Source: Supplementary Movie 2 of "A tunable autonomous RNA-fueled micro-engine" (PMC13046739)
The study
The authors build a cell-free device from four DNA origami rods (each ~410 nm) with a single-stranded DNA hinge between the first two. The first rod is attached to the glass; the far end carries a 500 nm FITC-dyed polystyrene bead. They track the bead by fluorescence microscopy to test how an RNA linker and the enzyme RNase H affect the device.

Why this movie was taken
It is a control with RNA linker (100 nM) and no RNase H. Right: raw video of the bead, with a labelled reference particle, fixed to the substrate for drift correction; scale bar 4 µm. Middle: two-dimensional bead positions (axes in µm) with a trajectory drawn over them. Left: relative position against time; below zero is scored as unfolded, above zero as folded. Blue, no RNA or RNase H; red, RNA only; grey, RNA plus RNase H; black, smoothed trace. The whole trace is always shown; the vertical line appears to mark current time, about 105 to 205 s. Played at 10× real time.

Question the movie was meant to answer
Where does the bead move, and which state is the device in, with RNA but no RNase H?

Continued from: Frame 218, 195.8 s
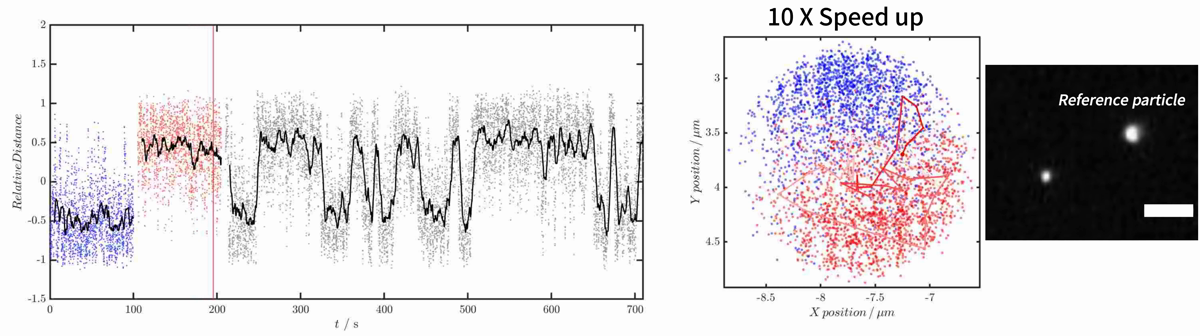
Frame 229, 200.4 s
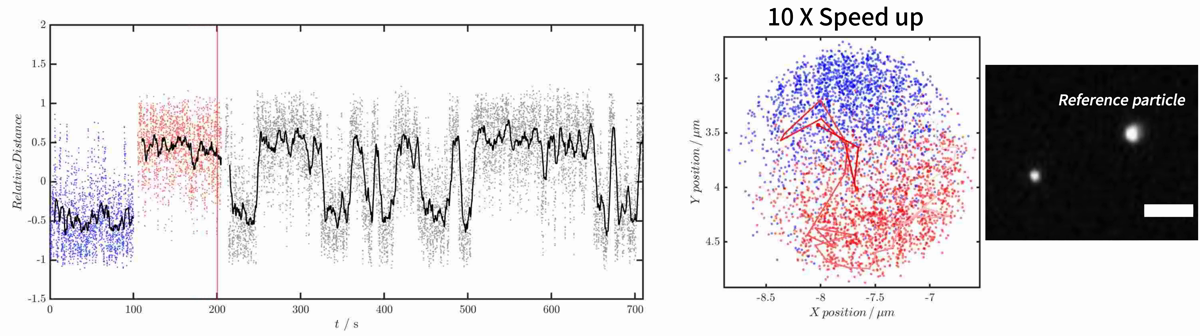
The RNA linker keeps the device folded on average, but the interval ends with the arm pointing into the RNA-free region, an excursion not yet reversed. The bead first completes its pending return, dropping to the folded side by 196.6 s. It then goes from the deep edge up to the border on the favoured flank at 197.5 s and is deep again by 197.9 s. By 198.7 s it has looped through the RNA-free fringe and come back around the rim, reaching the deep edge at 199.6 s. Within the next 0.8 s it climbs the sparser side and takes several positions in the RNA-free cloud, where it appears to remain.

The smoothed trace is still positive, near +0.3 to +0.4, and stays above zero to the end of the RNA-only period. Lasting opening is therefore unlikely. Thermal flexing with an intact bridge remains simplest, but brief release of one linker end is again possible. The gradual late sag could be chance clustering or a slightly loosened linker.

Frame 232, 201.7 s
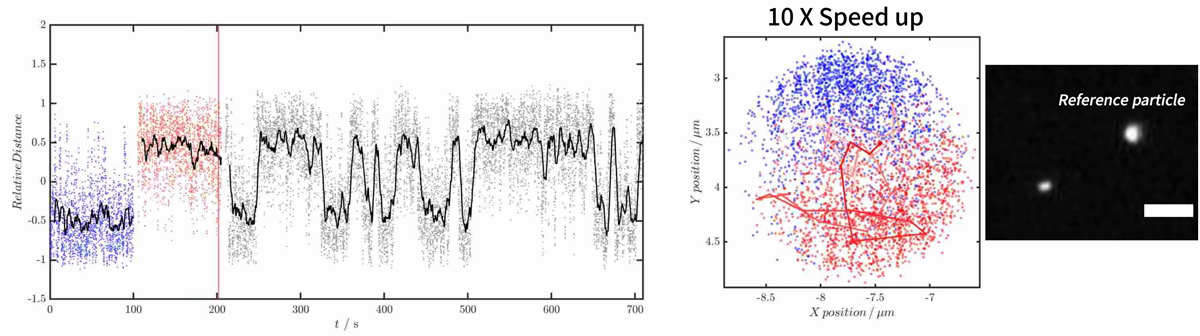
The RNA linker still holds the device folded on average: the arm's pending excursion into the RNA-free region ends in a full return within about 0.8 s. The bead first lingers, crossing the RNA-free cloud toward the favoured flank, turning there and dropping to the border by 200.8 s. It then falls to the deep side and sweeps out to the rim of the sparser flank by 201.2 s. By 201.7 s it has recrossed about 1.5 µm to the favoured flank, and its track climbs back to the border. The raw bead image still lies deeper, stretched sideways, so video and track may be slightly out of step.

The excursion lasted about a second in all, so lasting hinge opening is unlikely. Thermal flexing with the RNA bridge intact remains simplest, although one linker end could have let go and re-paired. Sweeps across the whole folded side show that the arm itself is still free. The smoothed trace stays near +0.3, so the late sag persists but is still far from the unfolded level.

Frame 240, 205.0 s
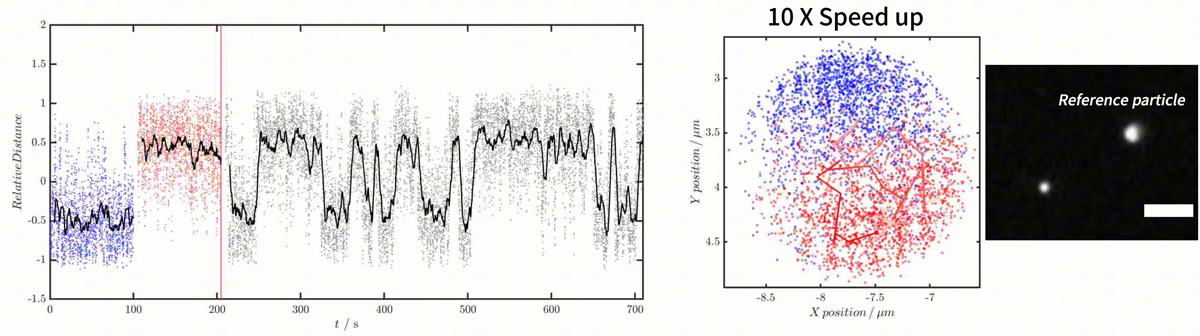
The linker-held device ends its RNA-only period still folded on average, with the arm free to swing. By 202.9 s the bead has travelled the favoured flank between its border and deep edge, and it circles there until 203.3 s. By 203.7 s it has climbed into the RNA-free fringe. It then crosses along the border, drops down the favoured flank by 204.6 s, and by 205.0 s has gone back inward and returned deep. The smoothed trace ends near +0.25 to +0.3, so the late sag never reaches unfolding.

Across about 100 s without RNase H, every filmed excursion reversed, most simply through thermal flexing around an intact RNA bridge, though brief release and re-pairing of one linker end remains possible. In the plotted data after this clip, the enzyme-containing record starts folded, opens within about 4 s and then switches repeatedly. That fits RNA cutting and rebinding. The enzyme record also used more RNA (500 nM), however, and one device cannot exclude chance or the solution change.

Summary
The device is a chain of four DNA origami rods fixed to the glass at one end, with a single-stranded DNA hinge after the first rod. The RNA linker probably pairs with DNA on both sides of the hinge, which biases the bead-carrying arm toward the folded side without freezing it. The bead started deep on that side at 105.0 s, and the smoothed trace, an average of roughly the preceding 5 s, first appears near 110 s at about +0.5, against about −0.5 before RNA. The arm then swung across the folded side, often crossing more than 1 µm within about half a second, as thermal diffusion allows. It entered the RNA-free region briefly many times, notably at 105.8, 113.4, 137.2, 146.0, 185.8, 188.3 and 200.4 s, and returned each time within about a second. The trace dipped to about +0.3 near 115 s and to +0.15 to +0.2 near 171–173 s, recovered, then sagged to about +0.25 to +0.3 by 205.0 s. It never reached the unfolded level. With no RNase H to cut it, an intact RNA bridge is the simplest explanation.

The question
With RNA but no RNase H, the bead moves mainly through the RNA-favoured half of a disc about 2 µm wide, and the device is folded on average throughout. The movie answers clearly where the bead goes and which averaged state is scored. The smoothed trace stays above zero from its start near 110 s to 205.0 s, and the 168.2 s track, mostly deep on the folded side, is typical. The frames at 146.0 and 188.3 s show that single positions cannot report the state. The movie only partly shows that unfolding needs RNase H. It follows one device for about 100 s, folded stretches with the enzyme (and 500 nM rather than 100 nM RNA) can last about 140 s, and hinge openings of a second or so would be hidden. The same device does open about 4 s into the enzyme record, which supports cutting but does not prove it.

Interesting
1. The arm makes subsecond to one-second visits into the RNA-free region (146.0, 188.3 s). They are probably flexing with the bridge intact (moderate confidence). In the authors' RNA-free control, the bead crosses to the opposite side about as often (roughly 12% of frames, against 11% here) and as briefly, so flexing alone can produce such visits. One linker end could still let go and re-pair. Comparing a covalently locked fold with linkers of different pairing strength would test this.

2. The folded bias weakens near 172 s and again late. This is probably chance clustering, because the RNA-free trace wanders almost as far from its mean, up to about −0.25, with no linker to loosen; a loosened linker remains possible (low to moderate confidence). The record with RNase H also has incomplete dips, near 310 and 590 s, so such dips need not involve cutting. Longer RNA-only records from many devices, compared with the locked fold, would show whether dips exceed chance; a hinge FRET pair would show whether the hinge opens.

3. Both states reach nearly the same outer radius but favour opposite sides, and the folded cloud leans obliquely. The anchored first rod probably holds a fixed direction, while other joints stay flexible (fairly confident about the first, less about the second). The bead also tends to look broader near the rim and sharper near the centre, as if the outstretched arm lowers it toward the glass. Changing the number of surface anchors, stiffening the other joints and tracking bead height would test this.

